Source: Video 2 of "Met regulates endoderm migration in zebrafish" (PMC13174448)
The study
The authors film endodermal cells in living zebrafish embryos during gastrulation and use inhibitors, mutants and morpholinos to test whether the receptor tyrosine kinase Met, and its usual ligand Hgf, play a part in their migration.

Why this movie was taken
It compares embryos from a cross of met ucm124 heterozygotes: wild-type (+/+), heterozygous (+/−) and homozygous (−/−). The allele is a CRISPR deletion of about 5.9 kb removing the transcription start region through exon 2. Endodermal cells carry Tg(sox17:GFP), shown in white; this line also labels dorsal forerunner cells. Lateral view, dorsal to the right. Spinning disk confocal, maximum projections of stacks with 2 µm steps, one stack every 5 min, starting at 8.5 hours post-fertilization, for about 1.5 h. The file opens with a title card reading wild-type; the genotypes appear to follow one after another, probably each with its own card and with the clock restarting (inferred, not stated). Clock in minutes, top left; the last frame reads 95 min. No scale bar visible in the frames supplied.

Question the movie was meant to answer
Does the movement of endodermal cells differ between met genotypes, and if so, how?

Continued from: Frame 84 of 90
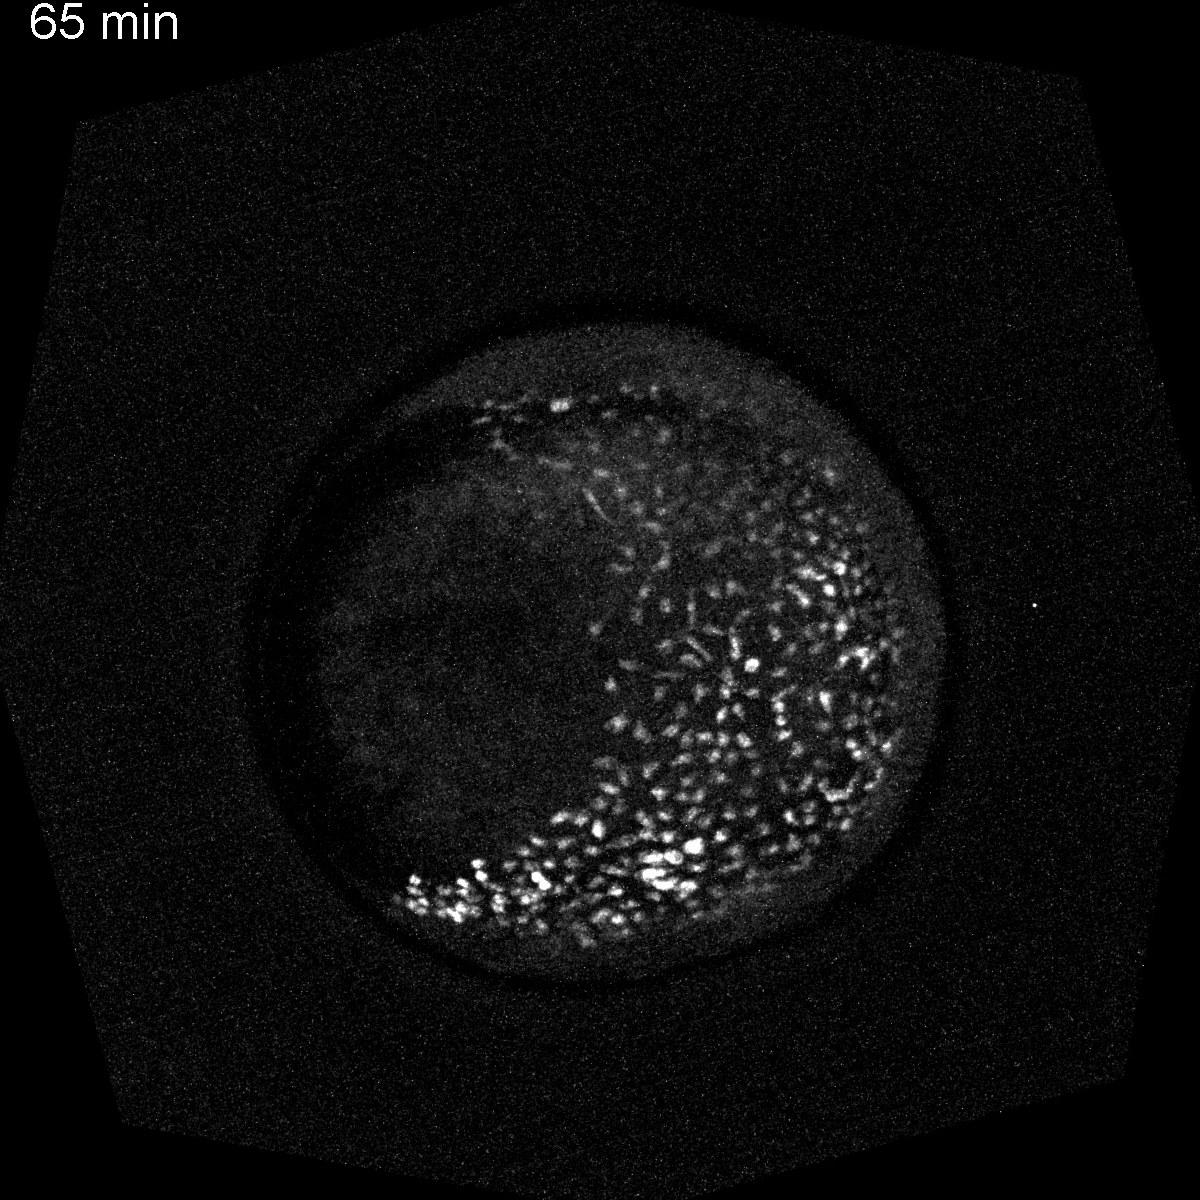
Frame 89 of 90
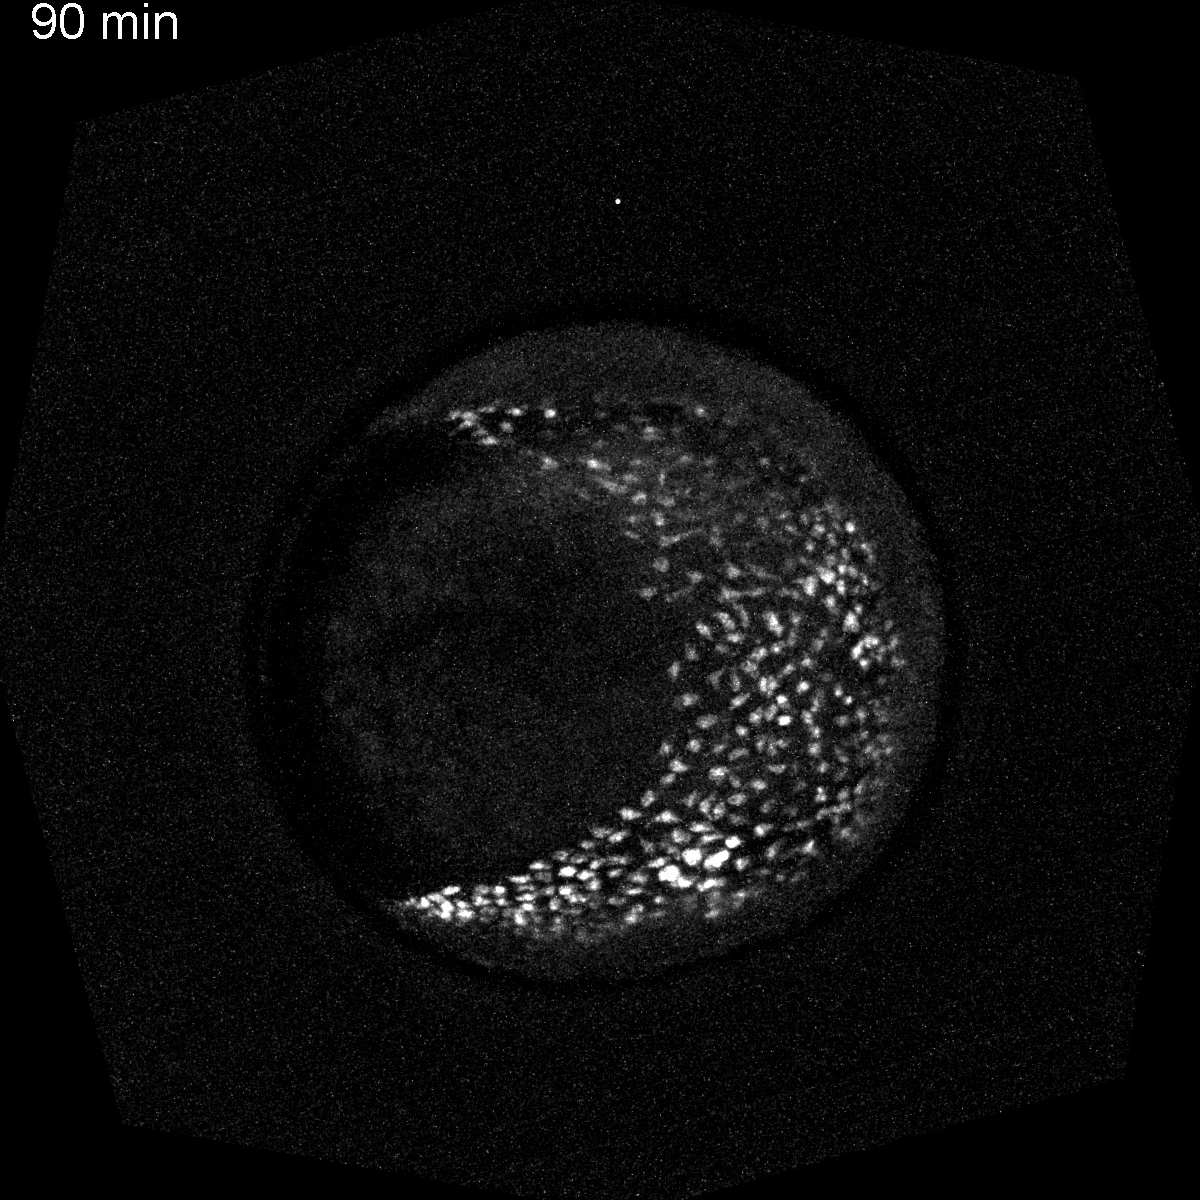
Endoderm without zygotic Met converges fastest in this interval: by 65–90 min the mid-lateral edge covers about 1.7% of the embryo diameter per 5 min, mainly dorsally, as fast as the wild-type edge and approaching the heterozygote's late pace. One animal-lateral straggler moves dorsally and animalward in small, regular steps, while bright cells near the dorsal side barely shift. The band therefore narrows and crowds, supporting a dorsalward fall in speed here too. Cells lacking zygotic Met can evidently reach full convergence speed; what differed was the slow start.

The loose star dissolves by about 75–80 min: its cells become more compact and evenly spaced while continuing dorsally. It was transient, perhaps brief mutual contact, crowding by dividing neighbours or a passing local pull, and did not block convergence. At 85–90 min, several animal-lateral cells lie elongated along the dorsoventral axis, consistent with polarised migration or stretching by tissue flow.

The ventrolateral tip stays populated but tapers, and the anterior file reaches farther over the animal pole. This concave, crowded band resembles both siblings' endpoints in form, but its border was already concave at the start, so the shape alone overstates how far these cells converged.

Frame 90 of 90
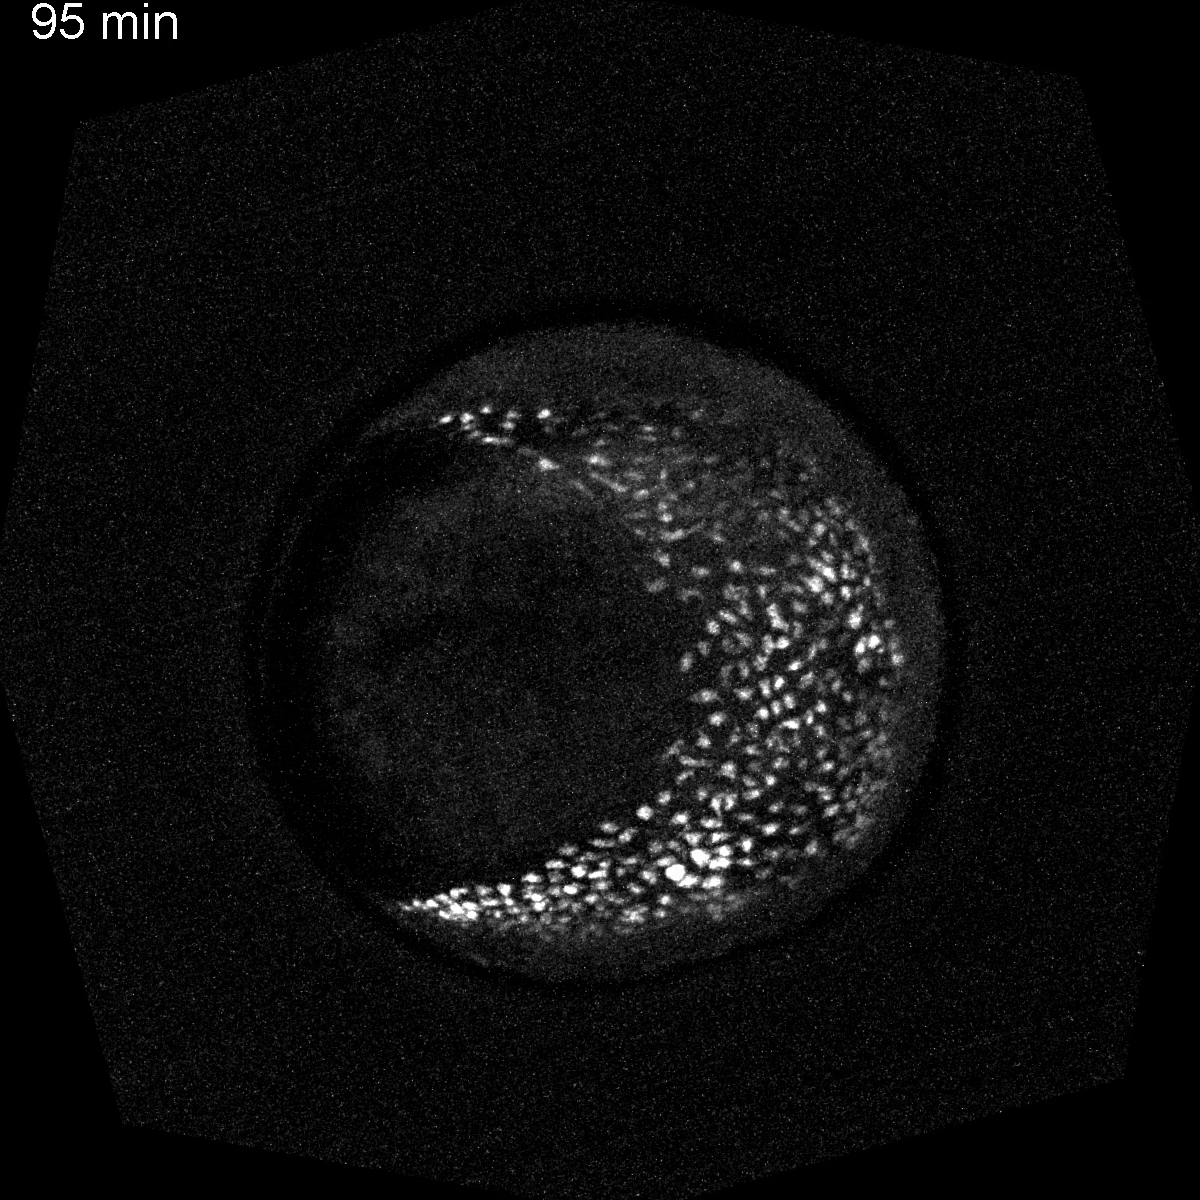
Endoderm without zygotic Met is still converging when the sequence ends at 95 min. In the last 5 min the mid-lateral edge cells step dorsally again, while the bright cells near the dorsal side and the large cells midway along the margin hardly move, so the band keeps compressing. The foremost anterior cells inch farther past the animal pole.

Motile-looking shapes persist: one mid-lateral edge cell draws out a process toward the dorsal side, and thin cells still line the animal-lateral edge. Farther ventrally, an edge cell becomes rounder and brighter while moving dorsally, perhaps entering mitosis.

All three genotypes end as a concave, crowded band, and all reach similar late speeds, so zygotic Met is not essential for convergence here. They did not travel equally, however: over the whole sequence the edge's dorsalward pace averaged about 1.1% of the embryo diameter per 5 min in this embryo, against 1.4% in the heterozygote and 1.5% in the wild-type, because these cells started slowly and went partly animalward. That could be a modest effect of losing Met, or only stage and mounting; one embryo per genotype cannot decide, and mesodermal carriage could hide part of a motility defect.

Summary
Endodermal cells carrying sox17:GFP begin filming at 8.5 hours as a dispersed sheet on the yolk, specified by Nodal according to earlier work. In all three embryos they converge dorsally and are still converging at 95 min. The wild-type edge keeps a steady pace, about 1.5% of the embryo diameter per 5 min. The heterozygous edge starts at about 0.8% and nears 2% by 60 min. The homozygous edge stays near 0.9% for 40 min, moving as much animalward as dorsally, then reaches about 1.7% by 60–95 min. Paths straighten as the slow starters speed up. Ventrolateral tip cells mostly move more slowly than the edge, and cells nearest the dorsal side barely shift, so a loose field becomes a concave, crowded band. Anterior cells also extend over the animal pole in the wild-type and, farther, in the homozygous embryo.

Cells stay mostly separate, elongate and sometimes draw out processes, consistent with protrusive migration. Many round up, divide and become angular again within 10–20 min while convergence continues. Shared steps among neighbours suggest common guidance, carriage by unlabelled mesoderm, or both. Homozygous cells briefly gather into a star at 50–65 min, beside several divisions; it dissolves by 75–80 min.

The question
The movie answers this partly. Endoderm with two, one or no working met copies converges, elongates, divides and reaches similar late speeds (frames 11–30, 41–60 and 71–90), so zygotic Met is not essential. Movement does differ: averaged over 95 min, the edge's dorsalward pace is about 1.5% of the diameter per 5 min in wild-type, 1.4% in the heterozygote and 1.1% in the homozygote, whose border was already concave at 0 min (frame 71) and whose slow, wandering phase lasts longest. This cannot be assigned to genotype. Met- and Hgf-intact control embryos in the study's other movies range from about 0.8% to 1.5%, and some also start slowly, so stage and mounting can explain it. The inhibitor-treated embryo, measured the same way, was slower than every control embryo and less straight than its own vehicle control early on, so a clear slowing is detectable, but again in one embryo. Other work lists met among genes that promote endoderm migration and reports that it switches on only after endoderm specification [PMC13344959], which makes maternal mRNA an unlikely mask. Mesodermal carriage or related receptors could still hide a role.

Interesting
1. Rounded, dividing heterozygous cells keep moving dorsally: a rounded pair keeps nearly 90% of the pace of neighbours at the same depth (frames 52–58). Mitotic cells usually withdraw protrusions, so mesoderm may carry them. Confidence is moderate for the motion and low for the cause. Co-track labelled mesoderm, and block endodermal Rac1 in mosaics.

2. Speed falls toward the dorsal side in all three embryos, compressing the band (frames 11–30, 49–60 and 84–90). A mesodermal convergence gradient or dorsal crowding could explain it. Confidence is moderate, because curvature foreshortens motion near the dorsal edge, although cells in mid-field already lag. Track cells in 3D on the yolk sphere, and compare embryos with reduced endoderm or impaired mesodermal convergence.

3. Divisions cluster in space and time: along the wild-type ventral-animal edge at 0–10 min (frames 11–13), at the heterozygous edge at 60–95 min (frames 53–60), and beside the homozygous star at 45–70 min (frames 80–85). Sister cells may share cell-cycle timing, or neighbours may respond to a local cue. Confidence is low to moderate with few events. Combine lineage tracing with a Fucci reporter and test clustering against randomised division times across genotypes.

